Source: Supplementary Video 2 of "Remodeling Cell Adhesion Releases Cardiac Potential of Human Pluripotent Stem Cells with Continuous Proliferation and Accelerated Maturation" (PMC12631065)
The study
The authors differentiate human pluripotent stem cells in monolayer culture. Cells are first taken to mesendoderm progenitors with the WNT activator CHIR99021 (Day 0). The authors then ask how detaching the progenitors and replating them on a new surface (passaging) affects which cell types form, alone or together with IWP2, a WNT inhibitor commonly used to direct cells towards heart muscle.

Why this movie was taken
It shows the live culture under the combined treatment. Progenitors were passaged on Day 2, treated with IWP2 on Days 2-4, then kept in DF medium (a defined basal medium) and filmed on Day 8. The cells are probably the H1 human embryonic stem cell line, the paper's default; the line is not stated for this movie. It is a single greyscale panel with no fluorescent marker visible, apparently transmitted light (probably phase contrast). There are 369 frames; frame interval, scale and split ratio are not given.

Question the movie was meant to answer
Does the culture show any contractile activity on Day 8, and if so, where in the field and with what timing?

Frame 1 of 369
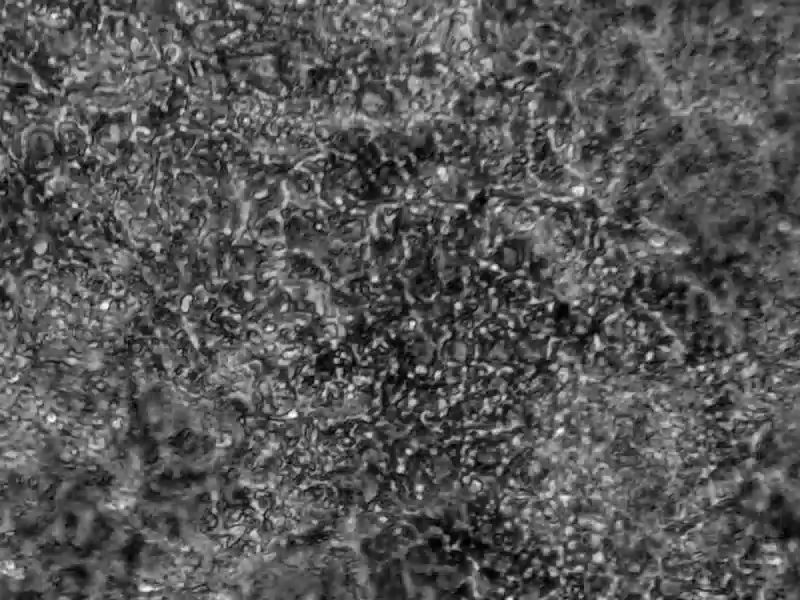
These human stem cell derivatives have grown into a dense, probably multilayered sheet. Cells crowd the whole field with no bare substrate, and their refractile edges and granules give the contrast. Toward one upper edge and the opposite lower corner the texture softens, probably because tissue there is thicker or lies out of focus.

CHIR99021 activated WNT signalling to make mesendoderm, a progenitor state that can still form heart, endoderm and other lineages. IWP2 then blocked Porcupine, the enzyme that lipid-modifies WNT ligands for secretion. In other monolayer protocols, this timed fall in WNT steers mesoderm toward cardiomyocytes, with beating often starting around Days 7-10. Detaching and replating on Day 2 adds another influence, since it breaks and rebuilds cell-cell and cell-matrix contacts, and the experiment asks whether progenitors so treated still yield working muscle.

If they do, spontaneous depolarisation should admit calcium, sarcoplasmic reticulum release should amplify it, and sarcomeres should shorten, with gap junctions synchronising neighbours. Non-contracting cells could also be tugged passively.

One still frame cannot separate resting from contracting cells, and shape alone does not identify cardiomyocytes here. The test is whether patches of the sheet shorten and relax repeatedly, and whether they do so together.

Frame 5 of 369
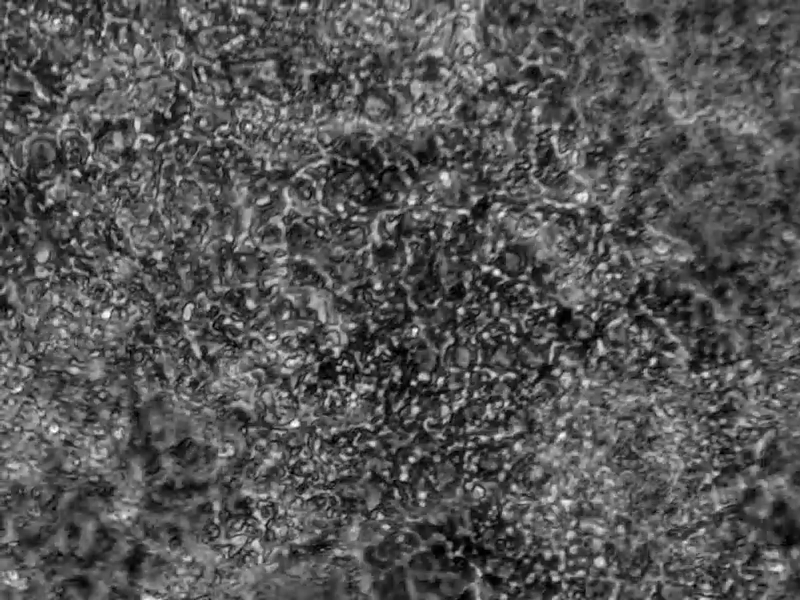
The sheet is being deformed, either by contractile cells starting to shorten or by tissue relaxing after an earlier beat. Cells and refractile granules move in one direction across all five frames, broadly toward the lower edge. The motion is uneven: cells around the softer-textured lower corner travel farthest, cells at the two upper corners about two-thirds to four-fifths as far, and cells along the middle of the upper edge and in the opposite lower part only about 35-55% as far. A rigid stage drift would shift every cell equally, so it cannot explain the pattern, although it or a focus change could add to it.

The steps shrink slightly, and the tissue lengthens a little along the direction of motion. That slightly favours the tail of a relaxation, as calcium is cleared and cross-bridges release, over the start of a new pull. In either case adherens junctions and shared matrix would carry force to neighbours, so many moving cells could be passive passengers, and the largest displacement need not mark where force arises. No reversal has occurred yet, so neither a beat nor its rhythm is established.

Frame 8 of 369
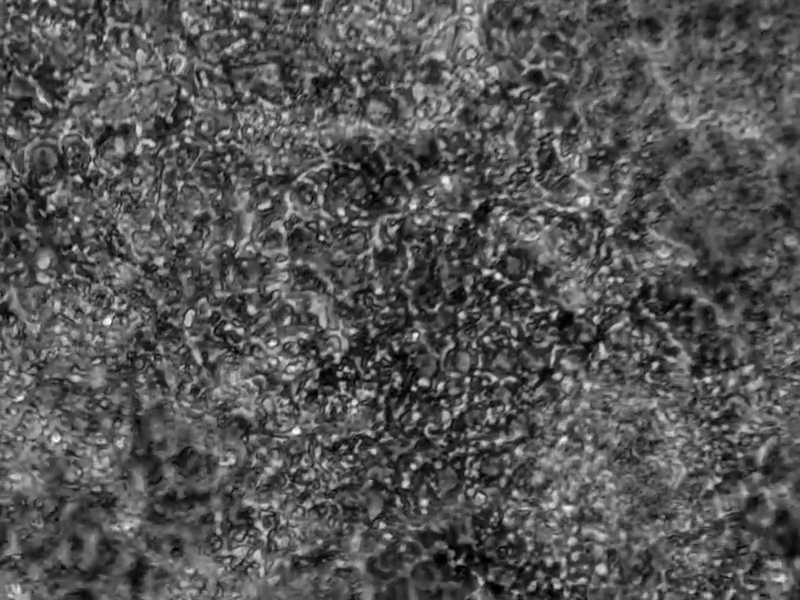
The sheet is still being pulled in the same direction, and the pull now strengthens. Cells and granules shift only slightly over the first two steps, then make a clearly larger jump into the last frame, most plainly in and beside the softer-textured lower corner. A quickening pull fits the rising phase of a contraction somewhere, when more calcium-activated sarcomeres engage; passive recoil, which should slow down, fits less well.

Cells near the lower edge move about two to two and a half times as far as those above them at the top. On the opposite lower side the displacement is smaller, about half to two-thirds of that at the corner. The tissue between the lower and upper edges is therefore being stretched along the direction of motion. If muscle is pulling, the shortening cells probably lie near or beyond the lower edge, with the central sheet yielding passively for now. Stage drift alone would not produce this gradient. Nothing has reversed, so a complete beat remains unproven.

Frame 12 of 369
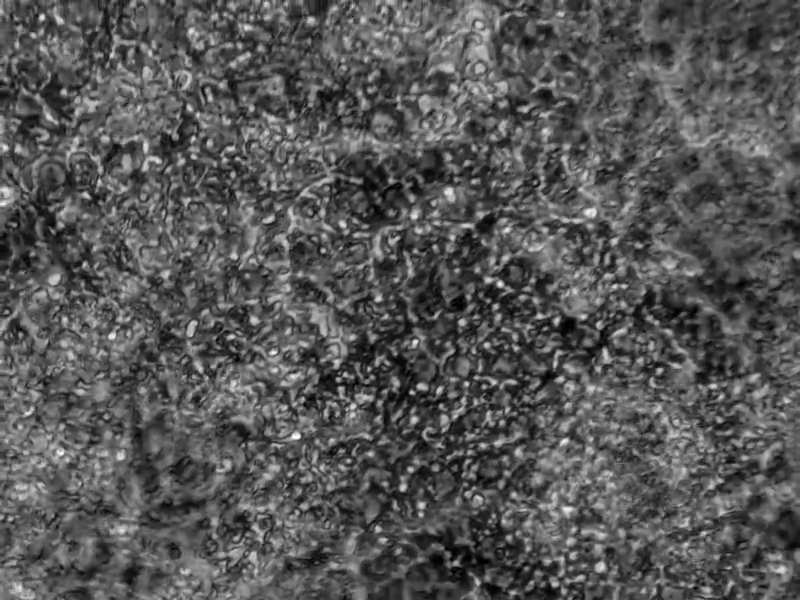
The sheet makes its first reversal, and its own tissue now shortens, which makes muscle the likely driver. Around the softer-textured lower corner, cells keep moving toward the lower edge for two large steps, nearly stop, then clearly turn back. The sheet is stretched by about 2% along this direction at frame 9, but by frame 12 it is about 2.5% shorter than at frame 5. It has therefore gone past its starting length, which simple release of the stretch would not do. Probably tissue near or beyond the lower edge pulled first and cells within the field are now contracting in turn, as calcium engages their sarcomeres.

The turn is not simultaneous. Cells nearer the lower edge slow and return first, while those near the top are still displaced with little sign of return. The upper far side also swings sideways, away from the softer corner. The order fits a contraction spreading from the lower tissue upward, although delayed force transfer or a second patch could add to it; a rigid stage movement would turn all cells together. Rhythm remains unproven, and motion does not show electrical activity.

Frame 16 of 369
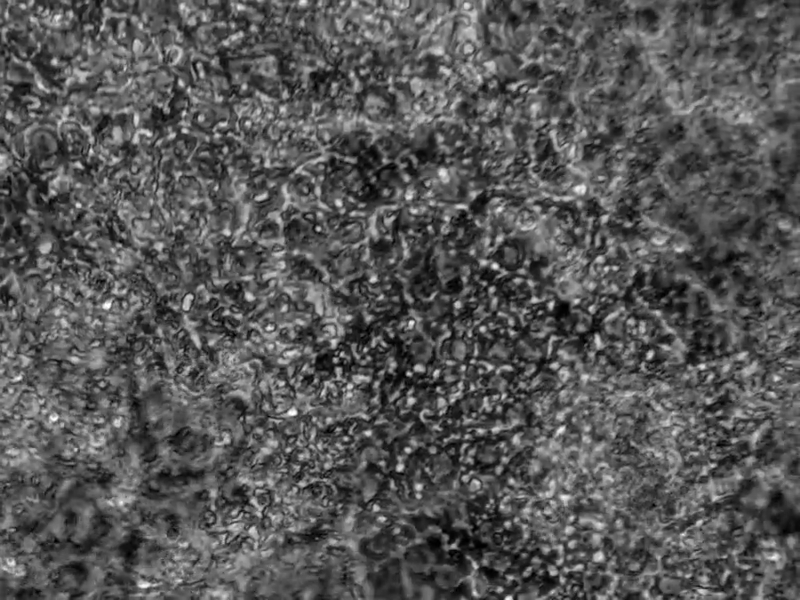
The sheet reaches its shortest state and then starts to relax, while the return that began near the lower edge spreads through the tissue to the upper region. Shortening peaks at about frame 13, when tissue on the softer corner's side covers nearly 6% less area than it did at frame 5; from frame 14 it slowly lengthens again. The first, fast part of the return therefore fits active shortening of cells within the field. The later, fading part probably combines relaxation, as calcium is cleared and cross-bridges release, with elastic rebalancing of neighbouring tissue against viscous drag.

The return is uneven. Beside the softer lower corner, cells cover half or more of the distance in the first step and little in the last. Cells at the upper far corner travel farthest, those on the softer corner's side slightly less, those in the centre about 60% as far, and those along the opposite lower edge about a third as far, having begun to return earlier. The tissue by the softer corner ends beyond its frame 1 position. One pull and return is now visible, consistent with a beat; a repeat is needed to show rhythm.

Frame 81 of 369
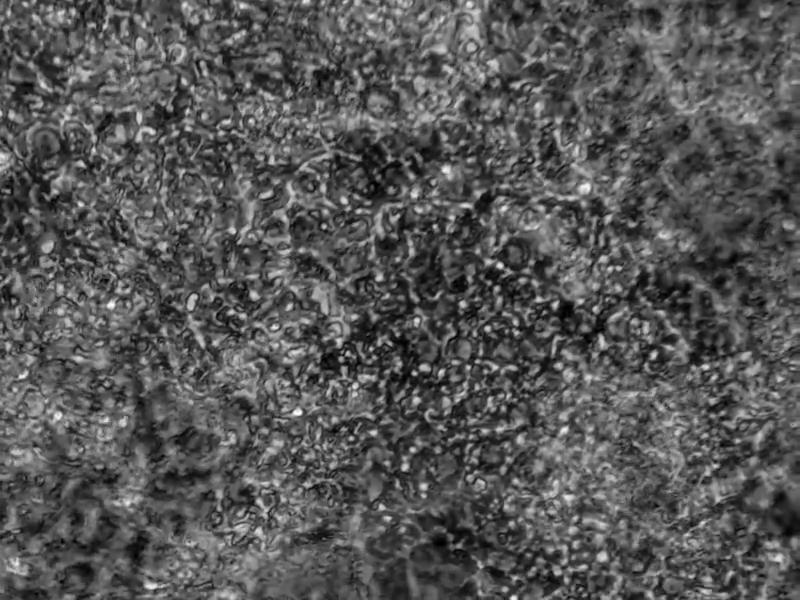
The culture is contracting repeatedly, which makes spontaneously active muscle, probably cardiomyocytes, the best explanation. After the first beat the pull peaks near frames 26, 43, 59 and 75. The spacing is uneven: about 14-15 frames, then 17-19, then 16. In the long gap the tissue drifts back from its upper extreme, slows and almost stops at an intermediate position. That plateau is the best estimate of rest, so the upper extreme is not rest but an overshoot.

In the beat near frame 75 the sheet is first stretched by about 2% along the pull, then shortens to about 3.5% below its resting length by frame 78, and has regained about half of that by 81. Tissue in the field probably contracts after being stretched by neighbours nearer the lower edge, and the slow creep between beats is mainly its relaxation. Relaxation slower than shortening is usual for cardiac muscle.

The frame 26 beat also swings the sheet sideways, away from the softer corner; the beats after the gap run nearly straight in the lower field. Pacemaker-like depolarisations with calcium release and reuptake would explain the repetition, but beat rate and cell identity remain unknown.

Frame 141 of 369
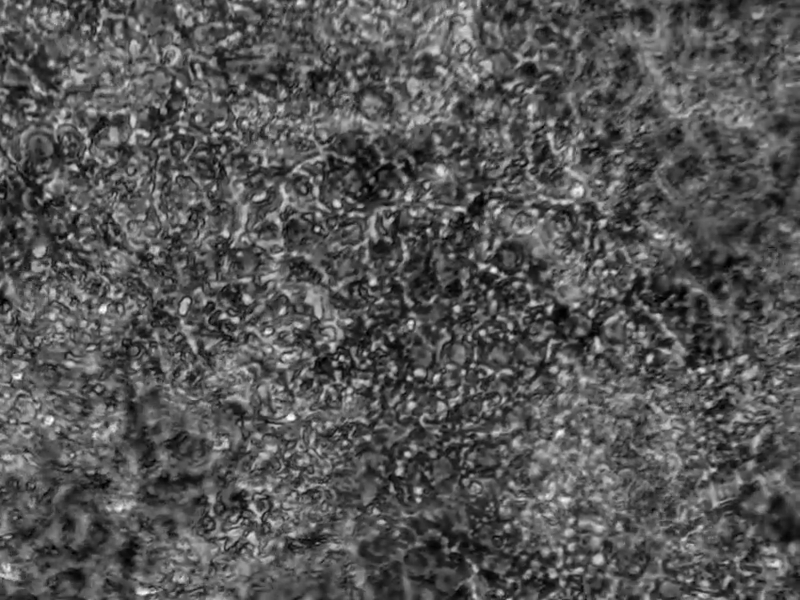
The culture keeps beating, with pulls peaking near frames 90, 105, 119 and 134, so its contractile activity is sustained. The intervals have shortened to about 14-15 frames, and the character of the beat is changing. Beat by beat, the jump gains a sideways component away from the softer-textured lower corner. At frames 133-134 almost the whole field swings toward the far side; on the corner's side this looks like movement toward the centre. The far side moves the same way, so it is not a convergence on the centre.

The order of shortening turns with it. Near frame 75 it passes mainly from the lower tissue upward; by 134 the far side shortens clearly before the softer corner's side. Tissue swings toward the region that shortens first, as expected if that region pulls on neighbours not yet active. A gradually shifting excitation source, or two patches firing with a changing delay, could explain this; calcium timing and the force origin remain unseen.

After this beat the cells return by about 139, with the same neighbours. Their resting offset shifts with the swing, so it is largely part of the mechanics rather than one-way stage drift. The sheet is not visibly tearing or rearranging.

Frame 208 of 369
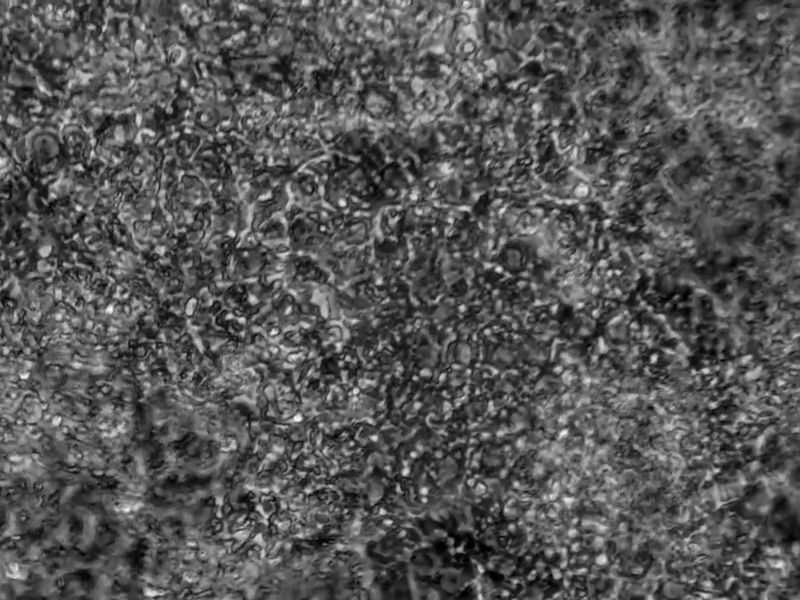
The culture pauses slightly, then beats in a reset pattern. After the strongly sideways beat at 134, tissue relaxes to a nearly steady position around frames 145-150, and the next peak comes only at about 152, some 18-19 frames later. That beat runs almost straight toward the lower edge in most of the field, and shortening again passes mainly from the lower tissue upward. The following peaks, near 169, 184 and 200, come at shortening intervals of about 16.5, 16 and 15 frames, and the upper far side swings sideways a little more each time.

A late beat followed by quickening beats and a slowly returning sideways swing suggests that excitation order is reset and then drifts again. Two coupled pacemakers of slightly different rate, or one shifting source, could do this.

Beside the softer-textured lower corner, cells creep until 197, jump by 199, return fastest between 202 and 204, and settle by 206; at 208 they are creeping again. Tissue closest to the lower edge is already well back by 201, while upper tissue is still near its peak. The fast return carries the sheet to about 3% below its resting length, so it is probably active shortening, with the creep as its relaxation.

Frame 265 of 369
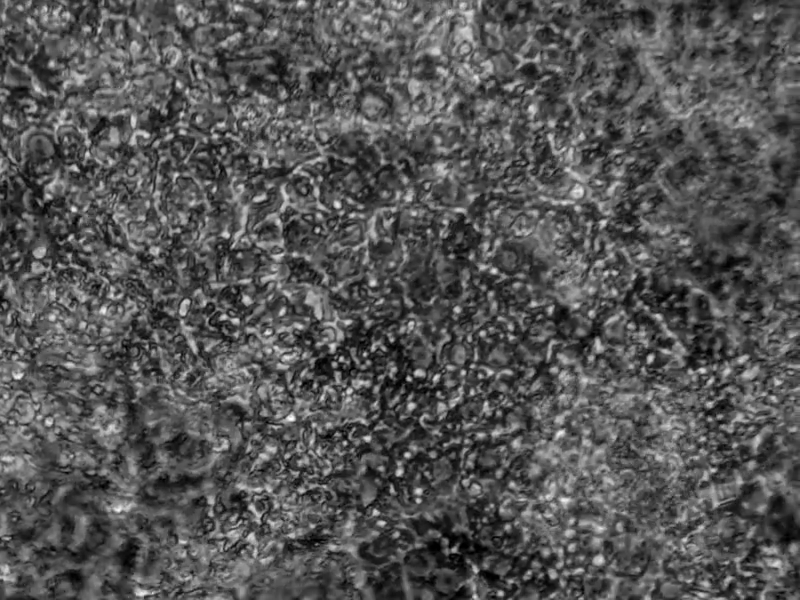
The culture is still beating, and its beats again change step by step. Peaks near frames 215, 229, 244 and 259 are about 14.5-15 frames apart, and each swings farther sideways, away from the softer-textured lower corner. By 259 the sideways movement on that side nearly matches the pull toward the lower edge, which is smaller than usual. The far side swings the same way, so the sheet is being drawn toward the far side, not toward the centre. Shortening now begins on the far side and reaches the softer corner's side later.

The repeat of this build-up argues against chance variation: the direction of activation probably rotates over successive beats while the interval stays short. A shifting pacemaker or a changing delay between two patches would fit.

Beside the softer corner, the pull builds from 252 to 257, peaks by 259 and is nearly undone by 263. During that fast return, tissue on this side shortens by up to about 4% below rest in both directions. The return is therefore probably active contraction there, and the slow creep its relaxation, in keeping with cardiac muscle. Cells keep their neighbours, with no sign of detachment, tearing or lasting contracture.

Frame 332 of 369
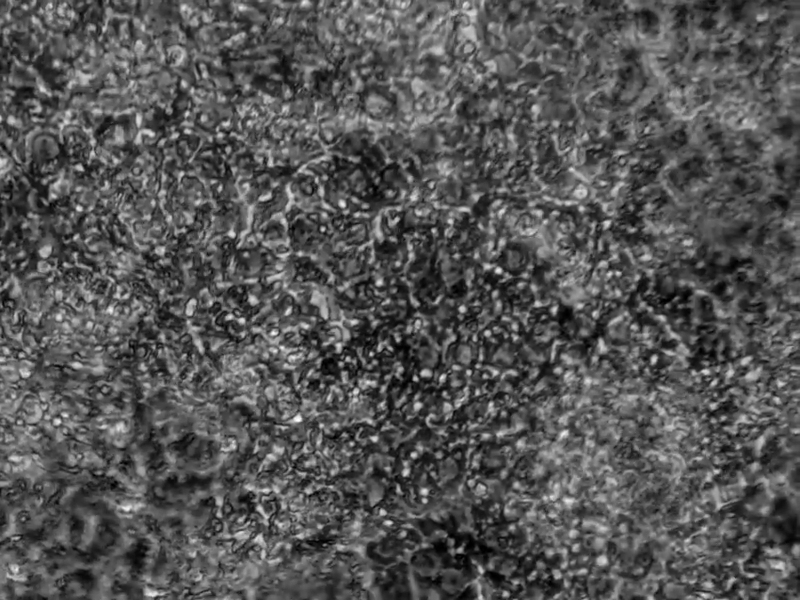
The culture is still beating with an intact sheet, but its rhythm is grouped rather than perfectly steady. After the strongly sideways beat at 259, tissue settles to a plateau around frames 270-274 and the next peak comes near 277, about 18-19 frames later. Peaks then follow near 293, 309 and 324, roughly 15-16 frames apart. The long interval again ends the run of sideways beats, so the timing and direction of activation are linked, perhaps by a conduction delay or by competition between two pacemakers.

The reset is less complete this time. Beats by the softer-textured lower corner become nearly straight, but the upper far side keeps a large sideways swing from frame 293 onward.

Beside the softer corner, cells creep until 321, jump by 323, return mostly between 325 and 328, and begin creeping again by 332. Tissue closer to the lower edge travels farther and is about a third of the way back by 325, when cells above it have barely turned. During the return the sheet shortens to nearly 3% below its resting length, so this phase is probably active contraction passing from earlier- to later-activated tissue. Cells keep their neighbours. Cardiac identity remains an inference.

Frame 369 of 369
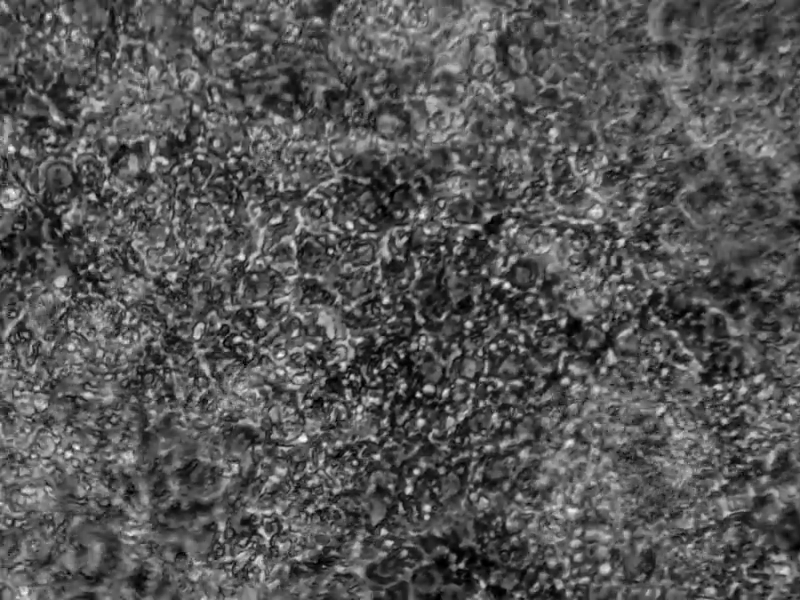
The culture ends the movie still beating. Pulls peak near frames 339 and 354, and a third is under way at the end; the spacing is about 15 frames. Beside the softer-textured lower corner, cells are mostly back by 358, rest only briefly around 360-361, then are pulled down again.

The beat itself travels. Cells nearest the lower edge jump between 366 and 368, peak at 368 and are already returning at 369, while cells farther up jump mainly between 367 and 369 and are still near their peak. By 369 the sheet as a whole has gone from stretched to about 2% shorter than at rest, so its own contraction has started. Lower tissue leads in both pull and return, favouring spreading activation or delayed force transfer over a simultaneous twitch. The sideways swing is growing again: it carries the whole field away from the softer corner, most strongly at that corner and at the upper far corner.

Day 8 contractility is thus rhythmic, widespread and mechanically coupled. Cardiomyocytes remain the likeliest source, but displacement cannot identify them, locate the pacemaker, or separate the effects of passaging and IWP2.

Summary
This dense sheet of stem cell derivatives behaves as a spontaneously contractile tissue. Twenty-four pulls occur, on average 15.5 frames apart, with single intervals from about 14 to 19. In each, tissue creeps toward the lower edge, jumps to a peak while being stretched by about 1-2%, then returns within a few frames, shortening to about 2-3.5% below its resting length along that axis. It then relaxes slowly. The likely sequence is that tissue near or beyond the lower edge contracts first and stretches the field, then cells within the field contract and relax. Cells keep their neighbours throughout, so junctions and matrix tolerate the strain.

Lower tissue peaks about 1.4 frames before upper tissue in beat after beat, consistent with spreading activation or delayed force transfer. Periodic depolarisation, calcium release and sarcomere shortening, probably in cardiomyocytes, would explain the cycles, but none of these was imaged.

Beats come in groups. Intervals shorten from about 16-17 to 14.5 frames while the jump swings increasingly sideways, away from the softer-textured corner. After the most sideways beats (near 26, 134 and 259) there is a long interval of about 18-19 frames, and the next beat is straighter again.

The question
The movie clearly shows contractile activity on Day 8. Every region examined moves. Displacement is large by the softer corner and at the upper far corner, and smallest in the centre and lower far part. Local shortening below rest, not just displacement, shows that much of the field probably contracts itself, most strongly on the softer corner's side, although bulging of a multilayered sheet could add to it. The timing is rhythmic but grouped; without a frame interval no beat rate can be given. The first-moving source probably lies near or beyond the lower edge, shifting toward the far side late in each group, but it is not located. Without markers the movie does not prove cardiac identity. The paper's companion movie of passaged progenitors without IWP2 also beats regularly on Day 8, so IWP2 is not required for beating; neither movie has an unpassaged control, so the contribution of passaging is not shown.

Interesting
First, beat direction and interval are linked. Early in a group, shortening passes mainly from lower to upper tissue; late in a group, the far side leads. The build-up and reset occur after beats near 43 and 152, and less completely after 277. Two coupled pacemakers of slightly different rate, a shifting single source, or a conduction delay that grows and resets could do this. In other stem-cell-derived cardiomyocyte sheets, the direction of contraction changes with the site that is paced (PMC7511828). Confidence is high for the pattern and low for the cause. Voltage or calcium imaging over many beats would test it.

Second, the fast return overshoots rest and shortens the tissue, and in the long intervals tissue settles at a plateau between the two extremes. The return is therefore probably active contraction and the creep its slower relaxation. Confidence is moderate to high. Calcium imaging with traction-force maps, or cutting the sheet between regions, could confirm it.

Third, lower tissue leads in mechanical order, which need not be electrical conduction. Blocking contraction with blebbistatin during voltage imaging would show whether the wave persists; gap-junction blockers would then test coupling.

